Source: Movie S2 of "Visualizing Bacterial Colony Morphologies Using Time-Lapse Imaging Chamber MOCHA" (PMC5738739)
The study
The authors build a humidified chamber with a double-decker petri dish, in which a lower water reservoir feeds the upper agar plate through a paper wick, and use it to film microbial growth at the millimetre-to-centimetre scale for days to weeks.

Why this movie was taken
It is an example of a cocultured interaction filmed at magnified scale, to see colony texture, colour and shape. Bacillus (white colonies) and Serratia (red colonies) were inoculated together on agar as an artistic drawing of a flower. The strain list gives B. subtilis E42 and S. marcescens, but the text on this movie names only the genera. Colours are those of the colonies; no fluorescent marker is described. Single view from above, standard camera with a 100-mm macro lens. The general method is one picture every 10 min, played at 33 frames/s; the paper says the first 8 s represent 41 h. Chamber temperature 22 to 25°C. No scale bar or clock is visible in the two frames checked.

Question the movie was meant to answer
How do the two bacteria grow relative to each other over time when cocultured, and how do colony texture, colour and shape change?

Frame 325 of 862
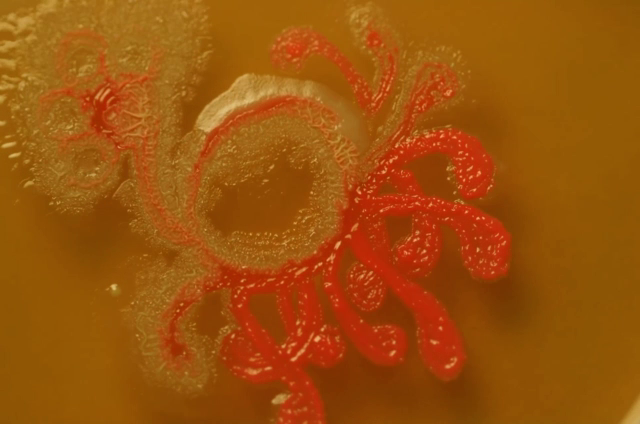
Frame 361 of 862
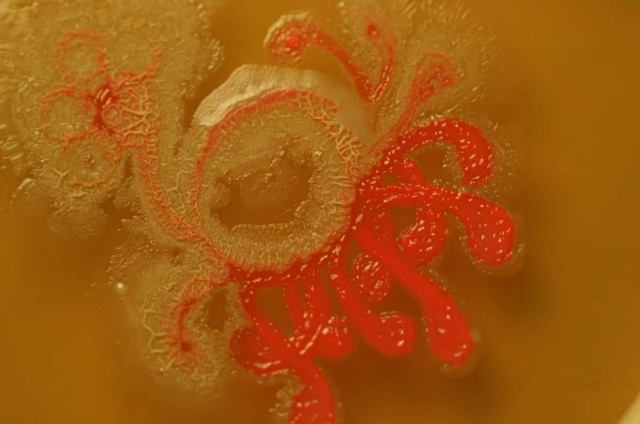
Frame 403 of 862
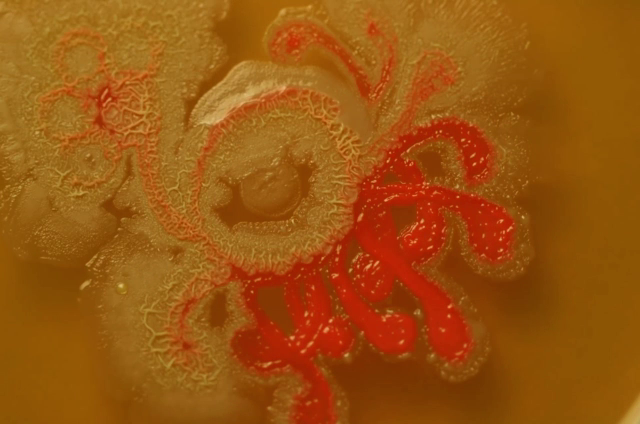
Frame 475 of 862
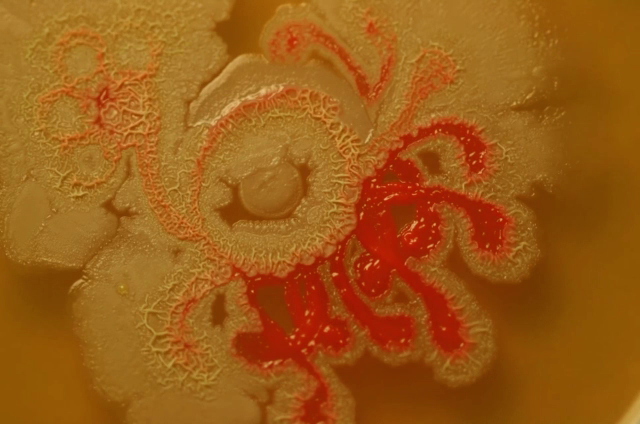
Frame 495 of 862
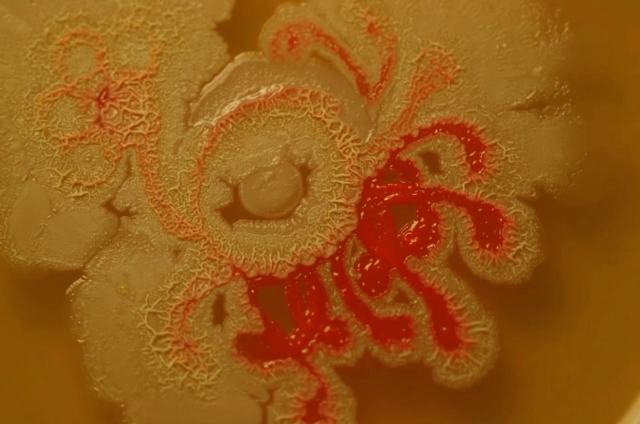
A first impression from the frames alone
Serratia fills the sheltered interior between strokes while its outer branches are being eroded. Seen: around frame 325 the strokes at the junction and bottom cluster are still largely distinct, with bare agar between many of them. By about frames 418 to 541 most of these spaces have become a continuous, glossy, strongly pigmented sheet that leaves only a few windows. Over part of the same period the outer branch cores narrow. The notes call Serratia confined and slowly losing ground, but its balance seems to reverse with position: it gains inside and loses outside. Inference: Serratia may win where it is locally dense, wet and cut off from Bacillus entry, or pigmented cells may simply flow together in a surfactant or water film. This would make colony geometry a refuge for the poorer spreader.

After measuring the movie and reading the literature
Sheltered Serratia persists rather than gaining ground
On this one plate the red bacteria did not take over the sheltered gaps in the claimed period: most of that red was already there, open gaps went to the white bacteria, and a thick red core simply outlasted thin branches as white growth moved in from outside.

No control plate, section or second coculture is available, so causes below are inference from one plate; 0 of 3 other movies opened hold this pair.

The first reader saw Serratia fill sheltered gaps while its outer branches were eroded. The branch loss is real. After correcting a shift that lasts to about frame 345, 4 of 4 branch or stem zones lose red after a peak; the lower-right branch falls from 46 px wide at frame 381 to 24 at 541 and 9 at 861.

The interior gain is mostly not in the claimed window. At 2 of 2 sites, 81-91% of the red at 541 was already red at 325. Thin, stippled strokes had thickened earlier. The junction gains only 4-9%, and the bottom cluster loses red overall to 541 at 3 of 3 thresholds. Open gaps between strokes end 91% Bacillus and 0% red by 541. The fully enclosed windows slow sharply after about frame 405: the three with reliable outlines keep 76% of their frame-325 area at 541, although the junction window alone closes by 42%. A global colour threshold gives much more closure, and window interiors redden slowly, so a thin pigmented film cannot be excluded.

What remains is persistence. Visible red retreats 8-10 px at the interior sites and 10-23 px on branches. The interior patches are up to 49 px deep, several branches only 19-24 px. A thick patch therefore keeps a core while a thin stroke is consumed from both sides. This is the likeliest reading (65%), but not complete: at equal depth the junction survives best, branch3 survives poorly even when deep, and time of first Bacillus contact does not account for it (Spearman 0.07). Local density, moisture or resistance could contribute; none was tested, and the second interior site does not clearly share the advantage.

I had considered the empty windows, ringed by Serratia, a distinctive feature. A comparison argues against that: 6 of 9 holes ringed by Bacillus also stay partly bare to the end. A general stop in spreading fits both.

The source paper already states that Serratia grows first and is then surrounded and engulfed, and its Fig. 2b shows the surviving core without analysing it. Bacillus engulfing a neighbour and refuges inside spatial patches are published elsewhere. A top view cannot separate killing from overgrowth. This is an ordinary new case of known behaviour.

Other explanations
1. Dense interior Serratia truly resists or wins (first reader). For: junction gains 4-9%; at equal depth it survives best and was contacted early. Against: cluster loses net red, open gaps go to Bacillus, window closing slows after about 405. Active gain about 7%; passive or active resistance beyond geometry about 20%, cause unknown.
2. Fluid or surfactant film. For: glossy late patch, window cores redden. Against: sharp window edges stay near-fixed after 405; highlight fraction in the junction patch did not fall (0.048 at 325, 0.068 at 541). No sections; about 8% as the main cause.
3. Colour artefact: pigment deepening and darkening push pixels over a fixed threshold. Shown as a contributor by global versus local thresholds. Does not explain branch loss.
4. Camera or plate movement: real, corrected.
5. Bacillus lying over living Serratia: cannot tell; 'retreat' means loss of visible red only.
6. Windows fenced by Serratia: tested, weak. Holes ringed by Bacillus also stay open: of 9 holes with at least 90% Bacillus ring at 541, 6 keep 26-47% of their area bare at 861. General end of spreading, or exhausted or conditioned agar, fits both.

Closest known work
PMC5738739 (source, opened): nearest of all, same plate. Same: early outgrowth, then surrounding and engulfing. Left over: the measured contrast between thick core and thin branches.
PMC5515258 (opened, passages): B. subtilis rings and engulfs B. simplex, which is eliminated. Same: ring then engulfment. Differs: prey species, no shape comparison.
PMC7870943 (opened, passages): printed E. coli patterns create refuges; cells nearest the toxin producer protect clonemates. Same: interior persists. Differs: colicins, submillimetre prints.
PMC10978900 (opened, passages): E. coli square streaks inhibit cells placed inside; the paper argues against nutrient depletion. S. marcescens there was non-pigmented and tested for borders in motility agar. Related to unfilled windows.
PMC2882925 (opened, passages): Serratia rubidaea; a colony engulfs another that survives; layout matters. Differs: clones of one species.
PMC6959979 (search result only, not opened): flower patterns in motile/non-motile mixtures on soft agar.
What is left as new: only a case, in one Serratia-Bacillus plate, of thick-patch persistence.

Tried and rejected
Global threshold for window area: drifts with colour (a check against 14). Sustained interior gain in the cluster: negative to 541 at 3 of 3 thresholds. One uniform erosion depth: rejected, 8 to 23 px. Arrival time as the cause of unequal retreat: Spearman 0.07. Serratia-specific fencing of empty windows, my earlier novel case: weakened because 6 of 9 Bacillus-ringed holes also stay partly open. Smoothing texture as proof of fluid: not seen in the junction. Repeat elsewhere: 0 of 3 movies have the pair.

